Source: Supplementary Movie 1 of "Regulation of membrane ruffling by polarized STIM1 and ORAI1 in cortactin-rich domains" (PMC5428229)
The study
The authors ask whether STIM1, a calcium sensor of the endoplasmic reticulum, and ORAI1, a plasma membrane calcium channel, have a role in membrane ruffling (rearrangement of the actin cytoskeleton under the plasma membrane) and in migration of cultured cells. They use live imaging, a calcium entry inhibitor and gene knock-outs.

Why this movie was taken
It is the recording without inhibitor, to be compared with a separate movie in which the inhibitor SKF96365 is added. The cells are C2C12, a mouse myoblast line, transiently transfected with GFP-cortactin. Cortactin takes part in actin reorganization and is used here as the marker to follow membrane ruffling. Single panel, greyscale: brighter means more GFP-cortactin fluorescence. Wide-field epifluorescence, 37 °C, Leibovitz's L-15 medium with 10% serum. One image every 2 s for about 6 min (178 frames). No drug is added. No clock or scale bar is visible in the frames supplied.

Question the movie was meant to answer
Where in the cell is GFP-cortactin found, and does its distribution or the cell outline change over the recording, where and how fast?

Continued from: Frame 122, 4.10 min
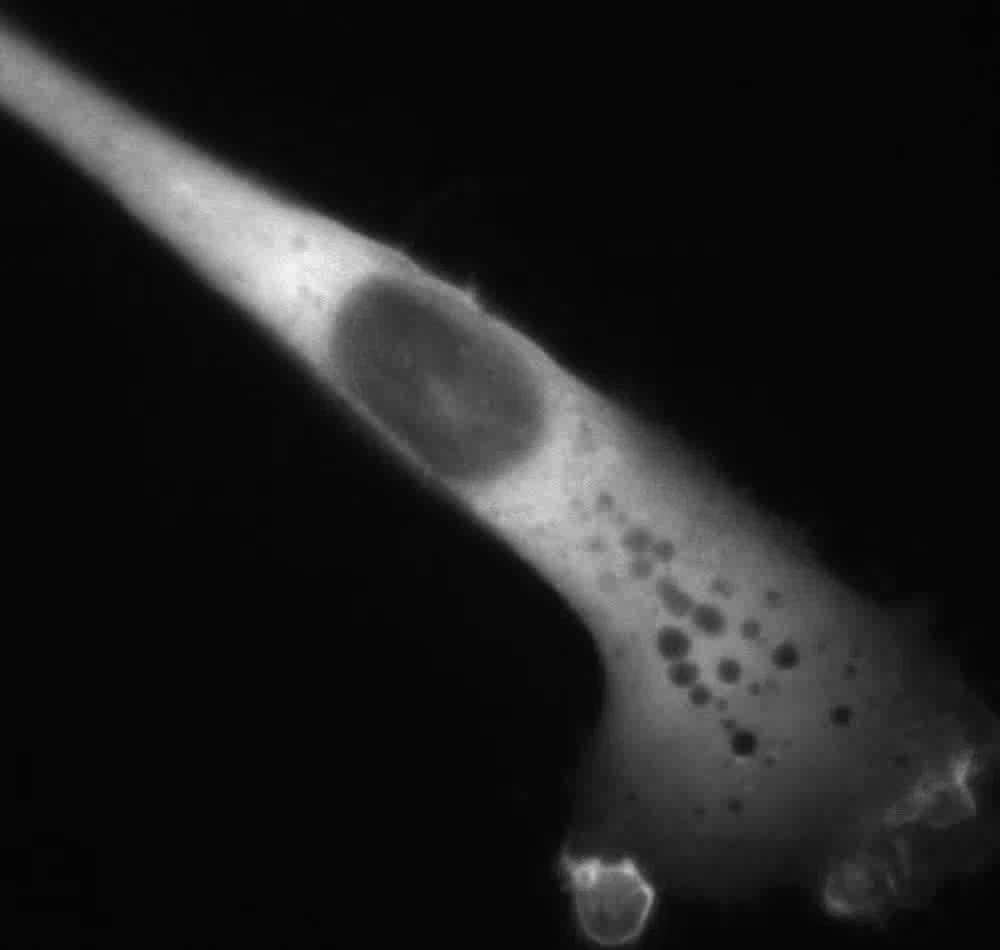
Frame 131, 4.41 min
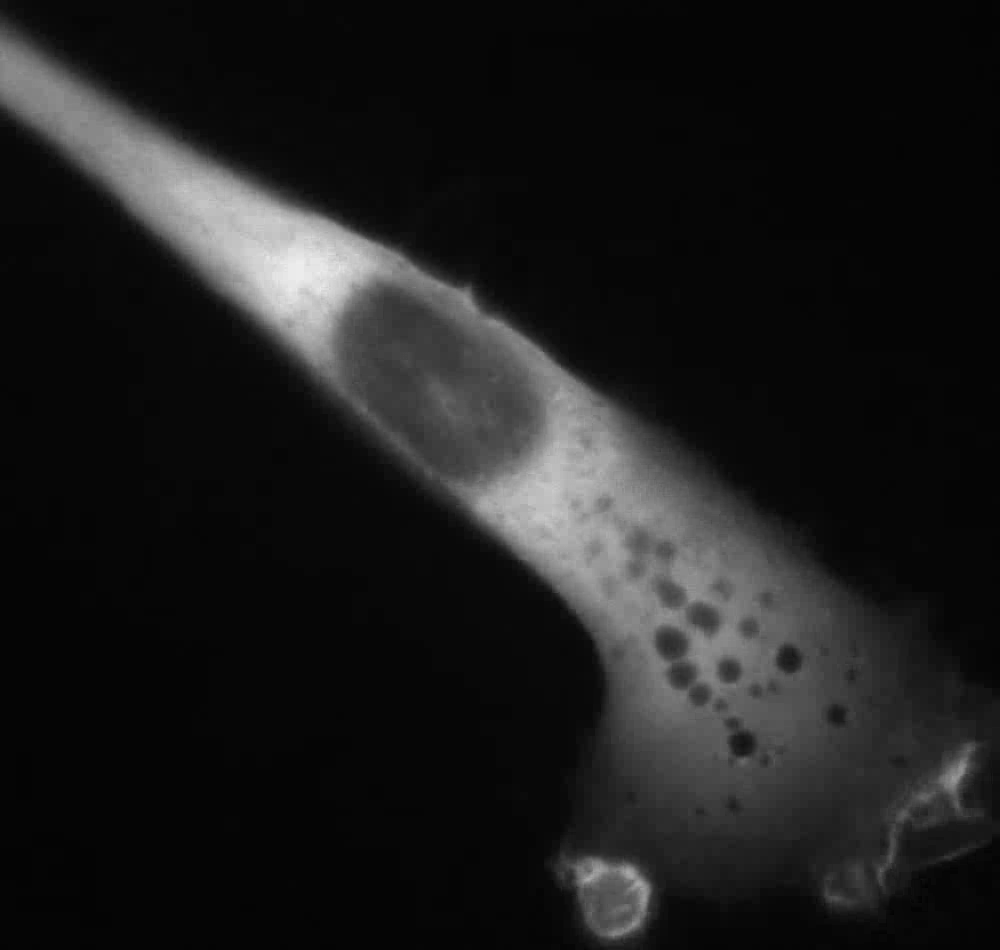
The myoblast is rebuilding folds at both corners while its nucleus shifts by only about 1% of its length, so the unpacking seen before the focus jump has given way to new folding. At the strongly ruffled corner, the forked fold lengthens from about 4.27 min into a thin, continuous cortactin ridge reaching toward the mid-front, and by about 4.34 min a faint outer edge marks a cortactin-poor sheet beyond it. Probably branched actin is packed into the crease while membrane spreads outside it, as in earlier cycles. The neighbouring patchy ring shrinks and dims.

The opposite lobe changes from angular to rounder and slightly smaller, and its cortactin rim becomes more complete on the cell-body side. This fits a raised cup drawing its margin together, but a lobe retracting or curling up would look similar; no sealed compartment enters the cytoplasm.

Most existing compartments barely move, though one behind the ridge drifts slightly inward. Those behind the nucleus fade, probably from a small focus drift.

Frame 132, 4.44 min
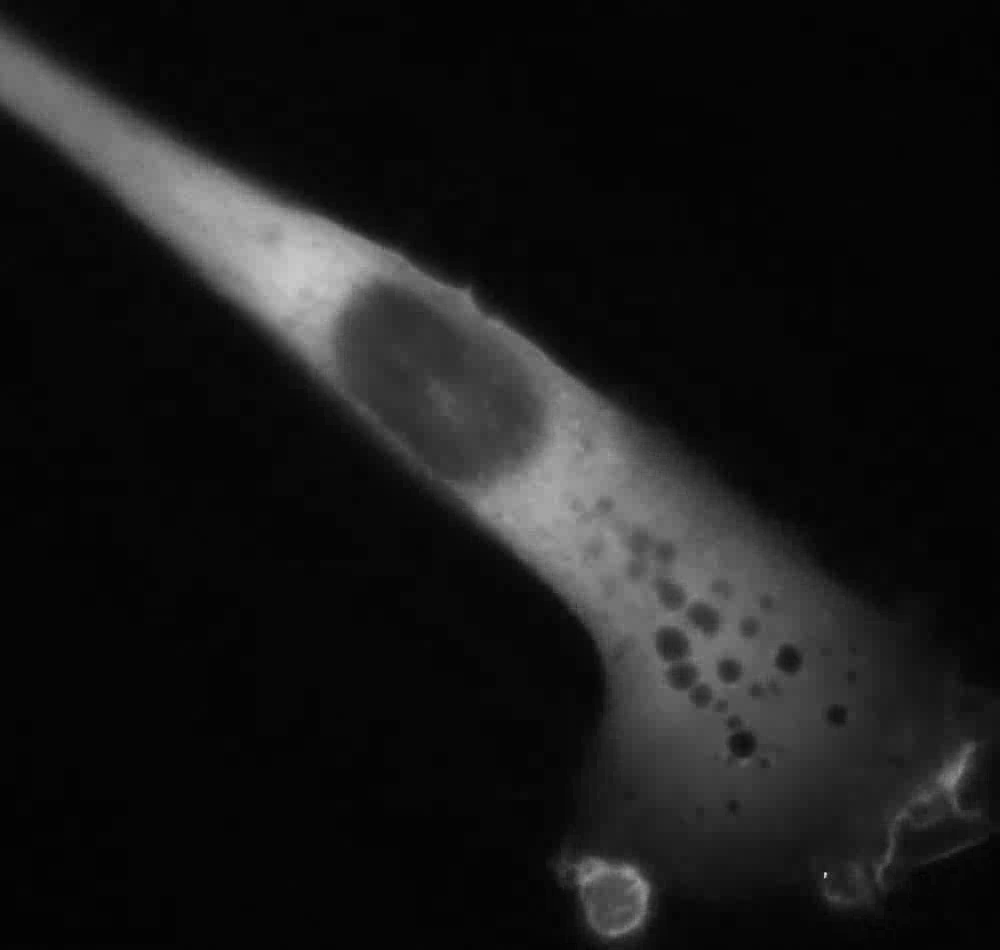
The myoblast has not visibly reorganised its actin in these 2 s. The ridge at the strongly ruffled corner keeps its forked shape and the faint sheet edge outside it, and the opposite lobe keeps its rounded, complete cortactin rim. Both structures therefore hold their form for at least seconds, in line with the tens of seconds over which folds have been built and lost so far.

GFP-cortactin signal falls by the same proportion, about 16%, in the cytosol, nucleus, front folds and body, so its distribution is unchanged. Loss or relocation of the protein would not be so fast and so even. A tiny speck by the patchy ring becomes the brightest point of the image at this moment, so the display was probably rescaled to that speck, perhaps a stray detector event; the dimming says nothing about the cell. A compartment behind the nucleus becomes visible, so the fading of such compartments was probably a matter of focus or small movements and not loss. The lobe still shows no sealing, so cup closure remains unproven.

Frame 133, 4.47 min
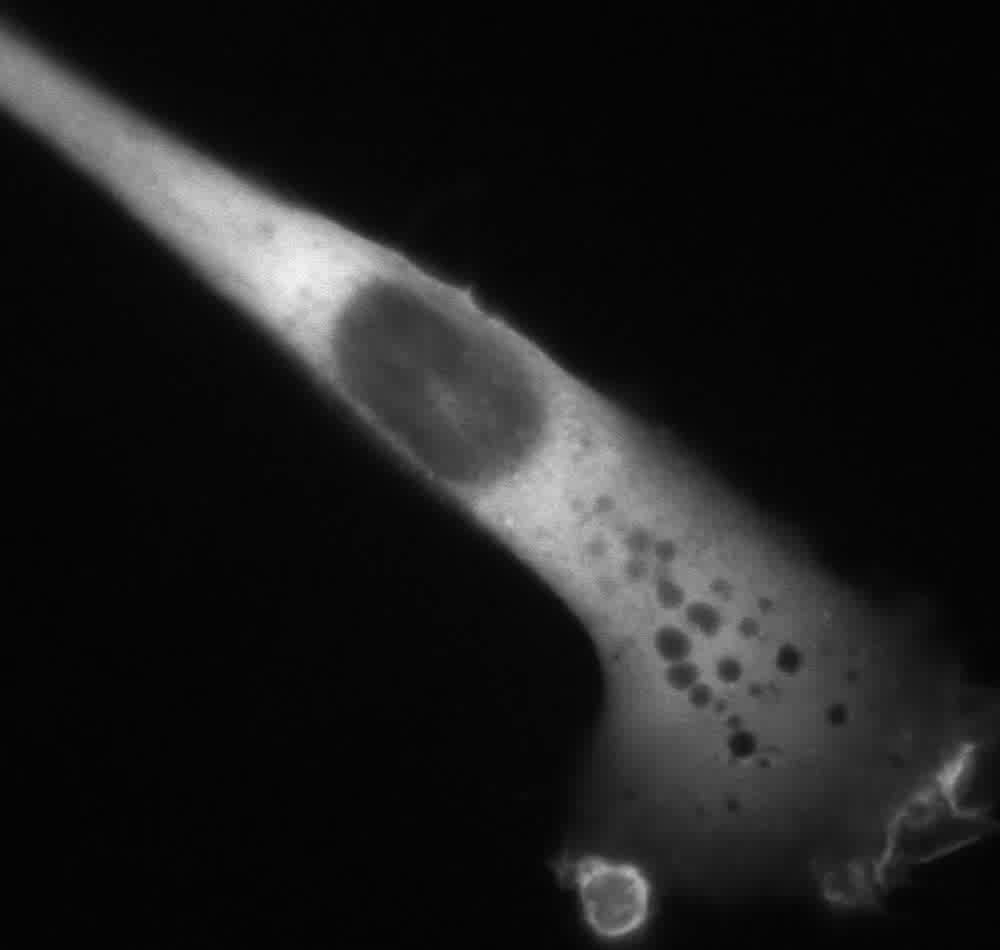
The myoblast has again not visibly reorganised its actin in these 2 s. GFP-cortactin signal returns to its previous level together in the cytosol, nucleus, front folds and body just as the bright speck disappears. A loss and full return this fast and this even, on both sides of the nuclear envelope, would not be expected from protein transport, synthesis or degradation. The recovery supports the reading that the display had been rescaled to the speck, and makes focus drift unlikely because the nucleus keeps its outline. Brightness in this recording therefore compares parts of the cell with one another better than it tracks absolute amounts over time.

The ruffling structures hold their form: the opposite lobe keeps its rounded cortactin rim, and the forked ridge keeps the faint sheet edge outside it. The nucleus and the compartments ahead of it stay in place, whereas the compartment behind the nucleus shifts toward the rear by about half its width, possibly carried by motors or cytoplasmic flow. No cup closure is seen.

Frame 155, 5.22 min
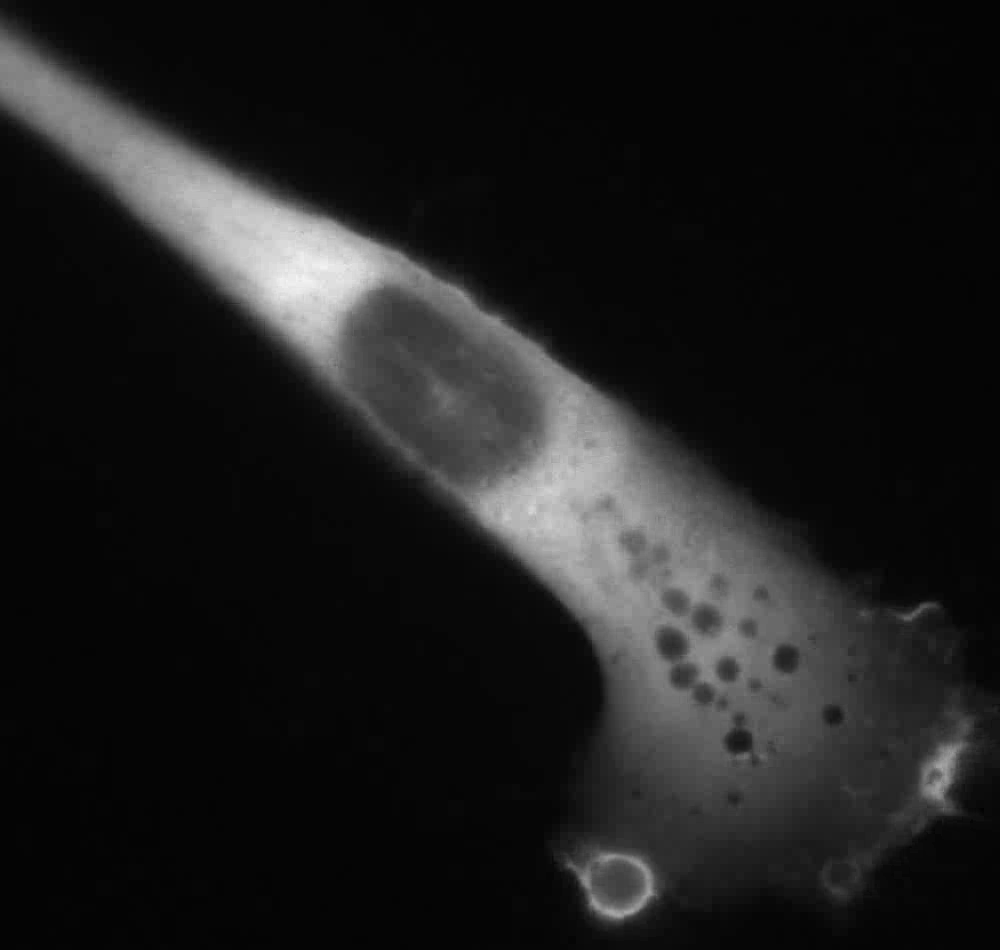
The myoblast is consolidating old ruffles at both corners and ruffling again on the flank side of its front, as its nucleus creeps forward by another 3% of its length. At the strongly ruffled corner, the long ridge toward the mid-front breaks down from about 4.85 min, leaving a compact, bright cortactin fold around a small dim gap. Branched actin probably disassembles along the ridge while the remaining sheet crumples; the gap could be a small cup, but no compartment leaves it. The neighbouring patchy ring thins to a faint circle.

Farther up the flank, a thin sheet becomes visible by about 4.7 min along the margin that carried the hooked ridge until about 3 min. Its edge gains cortactin from about 4.85 min, is a sharp, wavy fold by 4.98 min, and persists. So one stretch of margin can lose a ruffle and fold again within about two minutes, and the new fold takes only about 10 s to form.

The opposite lobe rounds into a smooth, thin-rimmed ring of similar size and is drawn toward the cell body by about a quarter of its width. Its interior is no darker than nearby cytosol, so a retracting, cytoplasm-filled, bleb-like lobe with cortical cortactin now rivals the raised cup; sealing is not shown.

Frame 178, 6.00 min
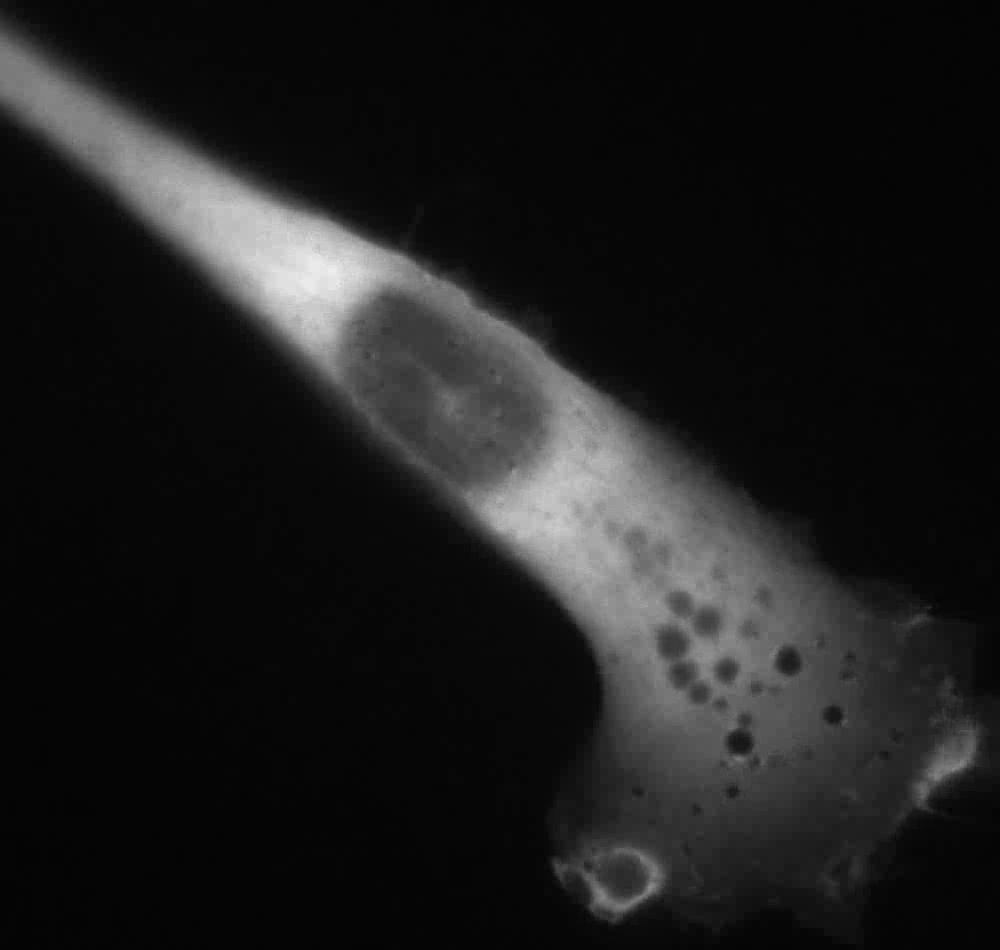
The myoblast is spreading thin membrane again around its front while its compact folds open out. Over six minutes of ruffling its nucleus has crept forward by about a seventh of its length, although the front shows no clear net advance. At the strongly ruffled corner, the small gap in the cortactin fold fills by about 5.63 min, and the fold broadens into a smoother patch by 6.00 min. Small compartments become clearer behind it, but none is seen leaving the gap, so refolding fits better than cup closure. The flank fold straightens, then shrinks to a faint streak, lasting about a minute, as a cortactin-poor sheet shows beyond it. Similar sheet appears mid-front from about 5.6 min. Focus drifted toward the substrate, as the flank fibre's return shows, so part of this sheet may have been there already.

The opposite lobe's smooth ring becomes angular and uneven, with small folds outside it. It does not seal, but it is drawn slightly closer to the cell body, so an open cup or a slowly retracting, bleb-like lobe regaining ruffles remains possible.

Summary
This polarised myoblast repeatedly remodels actin at its broad front while keeping its outline stable elsewhere. Thin, cortactin-poor sheets push out, then fold into cortactin-rich ridges that last tens of seconds. Probably Arp2/3-branched actin, stabilised by cortactin, drives the sheets, and poor anchorage lets them fold back.

At the strongly ruffled corner, a ridge formed by 0.6 min and broke up by 1.49 min, as new streaks appeared farther out. Folding recurred from 1.9 min, and again from 4.27 min after a loosening phase. Next to this corner, a smooth lobe spread from about 0.7 min with little early folding. A mid-front arch was largely lost by 3.05 min. The opposite corner folded at about 2.6–2.9 min, then from 3.2 min extended a lobe that gained a cortactin rim by about 3.9 min and kept it to 6.00 min. A flank ruffle arose at about 4.9 min where an earlier hooked ridge had faded after about 3 min.

The nucleus crept toward the front by roughly a seventh of its length, while the flank fibre stayed put. It moved about 4% of its length by 1.5 min, slowed until about 3.7 min, then moved about 4% per minute until 5.6 min. The front shows no clear net advance, although parts of it reach the edge of the field.

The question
GFP-cortactin forms a diffuse cytosolic pool, is weak over the nucleus, and is concentrated in folds at the front's corners and, intermittently, mid-front (0.00, 1.49 min). Its distribution and the front's outline change continually: folds appear within about 10–30 s and usually last tens of seconds to about a minute, while the rear and most of the flanks barely change (compare 0.00, 1.49, 4.07 and 6.00 min). For this cell, the movie answers clearly where and roughly how fast. Absolute speeds and cortactin amounts are answered only partly: there is no scale bar, focus shifts (4.07–4.10 min), and each image appears to be scaled to its own brightest point, as the brief dimming at 4.44 min shows. Any role of STIM1, ORAI1 or calcium is not tested here.

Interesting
First, the nucleus creeps forward while the large compartments ahead of it barely move, so their spacing shrinks. This could be actomyosin or microtubule motors repositioning the nucleus without front advance. I am fairly sure of the shift, not the mechanism; longer imaging with a nuclear marker, with and without blebbistatin or dynein inhibition, would test it.

Second, two cortactin-excluding compartments merged by about 0.8 min, and the product drifted inward, covering about four-fifths of its path by 3.05 min and then slowing (1.49, 4.07, 6.00 min). Fusing macropinosomes are plausible, but uptake was never seen. Fluorescent dextran in the medium, with a lipid-droplet dye as a control, would show their origin.

Third, the lobe at the opposite corner lasts over 2.5 min, longer than most folds, and from about 4.4 min is drawn slowly toward the cell body without visible sealing (4.44, 6.00 min). It could be an open macropinocytic cup or a bleb-like lobe with cortical cortactin. I cannot separate these; confocal stacks with a membrane marker and extracellular dextran would.

